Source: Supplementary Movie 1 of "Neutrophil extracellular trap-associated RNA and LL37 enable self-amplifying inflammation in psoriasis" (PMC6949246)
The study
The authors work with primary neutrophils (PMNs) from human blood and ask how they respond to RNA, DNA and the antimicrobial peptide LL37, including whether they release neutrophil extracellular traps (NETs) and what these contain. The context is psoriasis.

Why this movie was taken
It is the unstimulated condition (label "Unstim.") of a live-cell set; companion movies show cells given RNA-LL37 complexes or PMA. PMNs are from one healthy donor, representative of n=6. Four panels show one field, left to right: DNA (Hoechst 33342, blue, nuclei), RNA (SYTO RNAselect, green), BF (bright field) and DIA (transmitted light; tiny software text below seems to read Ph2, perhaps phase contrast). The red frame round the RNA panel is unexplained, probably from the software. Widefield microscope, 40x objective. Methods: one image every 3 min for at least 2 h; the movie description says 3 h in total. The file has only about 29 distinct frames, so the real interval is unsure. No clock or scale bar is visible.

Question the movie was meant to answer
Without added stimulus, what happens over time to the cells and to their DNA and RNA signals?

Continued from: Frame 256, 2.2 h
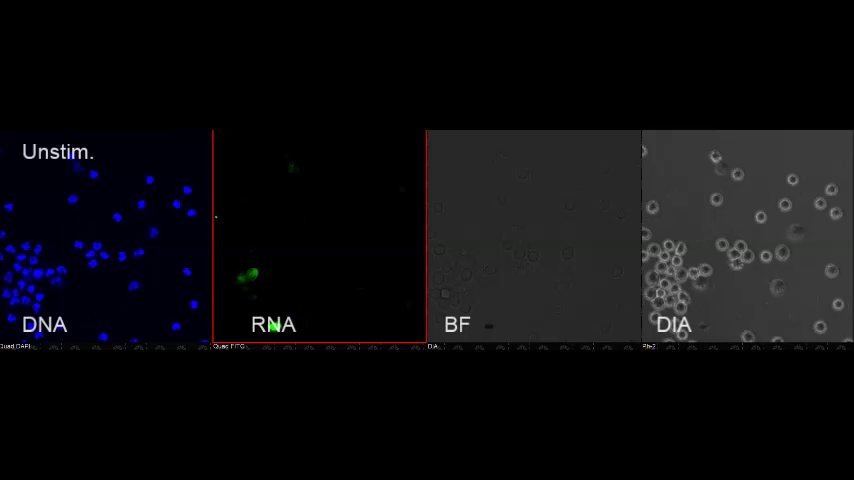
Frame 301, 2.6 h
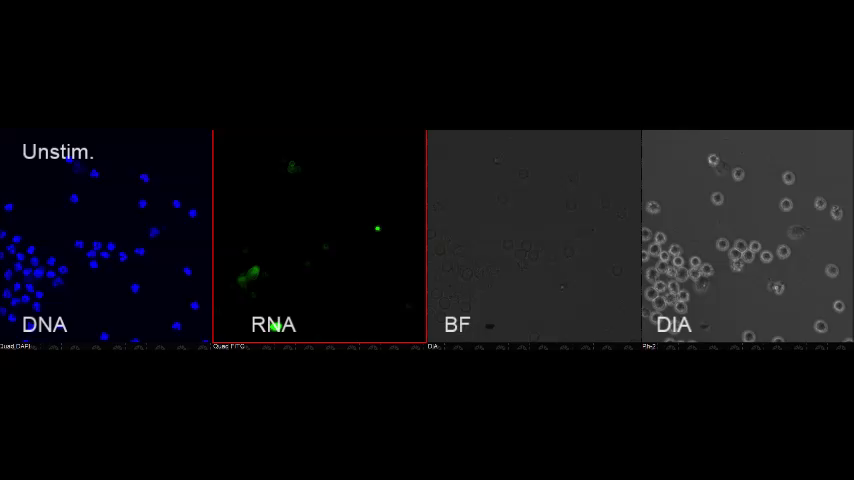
Another flattened neutrophil contracts. The older one below the mid-field chain stays broad and grainy at first, then draws in on the spot to a small, uneven, blebbed body while its widened, lobed nucleus becomes compact and very bright. Retraction would explain this and again argues against committed chromatin decondensation, but the blebs and condensed nucleus fit early apoptotic death at least as well. The chain cell that drew in earlier now gains a faint SYTO RNAselect signal over its compact nucleus, so it too may be deteriorating. The spread cell above the chain's right end simply stays flat, with no clear nuclear change.

The ragged upper cell strengthens in RNA signal, to nearly twice its level at 2.2 h, while its nucleus stays dim and broad. It is the clearest cell to break down where it is attached.

Two round cells drift in parallel, one into the chain and one to the left crowd, slowing as they arrive. The one joining the chain carries faint SYTO RNAselect throughout, so even a cell with a round rim can bind some dye.

A bright RNA spot appears at the rim of the spread cell with a dark bright-field speck, probably a newly landed particle. The leaky pair stays lodged in the crowd. No DNA strands lie outside cells.

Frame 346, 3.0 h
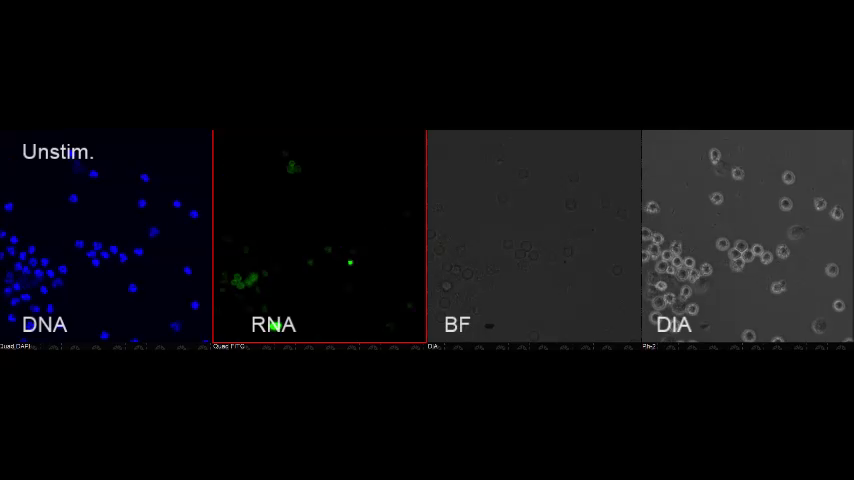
Slow damage now shows in several neutrophils, though most nuclei remain compact. In the left crowd, the leaky pair comes clear of overlapping neighbours. SYTO RNAselect resolves into a cell-sized cluster of small ring-like lobes beside an oval patch, and a faint, broad Hoechst haze largely shares these outlines. The haze is therefore probably the pair's own DNA, dimmed and broadened in two dead bodies; local lysis or an isolated spontaneous NET remains possible. Two cells at the crowd's left edge lose their bright rims and become weakly RNA-positive.

The ragged upper cell changes further in place. Its RNA signal is more than twice that at 2.2 h, and its broad nucleus peaks at about two-fifths of its 0.8 h level. Necrosis or a slow spontaneous NETosis could do this, but no strands leave it.

At the lower right, a round cell flattens within one interval; its nucleus then broadens and dims, and faint RNA signal appears. The contracted cell below the chain stays irregular with a compact nucleus and also gains faint RNA signal, so early death is at least as likely as retraction. Several round cells develop notched, granular rims, and nuclei with clear RNA signal roughly double, to about nine of 47.

The bright RNA spot leaves the spread cell, nears the chain and moves on with its dark speck, confirming a particle.

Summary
Without added stimulus, neutrophils go from drifting to adhering. At 0.0 h most are round with compact nuclei and no detectable SYTO RNAselect signal. Flow carries loose cells about three cell widths per interval past a few anchored ones. Only about a quarter of nuclei hold still up to 1.1 h, nearly half by 1.2 h and over four-fifths after 2.2 h; many collect in a left-hand crowd and a mid-field chain. Some attached cells flatten, probably through integrin contacts and actin-driven protrusion, and their nuclei widen and dim. One spreads in place by 1.8 h. Two others draw in again by 2.2 and 2.6 h and their nuclei become compact, but both end irregular and faintly RNA-positive, so retraction and early death are hard to separate.

A few damaged cells carry paired Hoechst and RNA signals from 0.4 h. A leaky pair lodges in the left crowd, where by 3.0 h its lobed RNA patches and faint, broad DNA largely share the same outlines. The ragged upper cell breaks down while attached: from 0.8 to 3.0 h its nuclear peak falls to about two-fifths and RNA signal builds up. The brightest RNA objects coincide with dark bright-field specks, so they are probably particles.

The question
Partly answered. Most unstimulated neutrophils stay intact to 3.0 h, with DNA in compact nuclei. RNA signal rises slowly, from undetectable to clear over about nine of 47 nuclei. No DNA strand or widespread NET release appears; the ragged cell and the pair could be necrosis or isolated spontaneous NETosis. In other work about 4% of unstimulated neutrophils scored as NETotic at 3 h (PMC5423591). In the companion movies, by contrast, roughly nine-tenths or more of nuclei are RNA-positive by the end of RNA-LL37 or PMA treatment, and many cells lose their phase rims. The RNA display differs between the movies, with the black level here clipped, so only the pattern is comparable, not brightness. One donor, uncertain timing and SYTO RNASelect's partial binding to DNA (PMC9607629) limit the conclusion.

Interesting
First, spread cells take different courses. Some nuclei compact again as the cell draws in (2.2 and 2.6 h), one stays flat, and the ragged cell's fades for good (0.8 to 3.0 h). Flattening alone thus does not commit a cell to NETosis. I am confident of the nuclear changes, less of the cause. Confocal stacks, citrullinated-histone and annexin V staining, and an impermeant DNA dye would separate spreading, apoptosis and NETosis.

Second, RNA signal appears late over several attached cells, not only the drifting damaged ones (2.6 to 3.0 h). Leaky membranes, more accessible nucleic acid or dye binding to DNA could explain it. Confidence in the rise is good, in RNA as its source low. RNase and DNase treatment would test it.

Third, cells stop although flow continues: at 1.8 to 2.2 h a leaky body still crosses nearly five cell widths per interval while most nuclei stay put. This favours growing adhesion over weakening flow, with moderate confidence, since local flow may differ. Tracer beads and integrin blockade would test it.

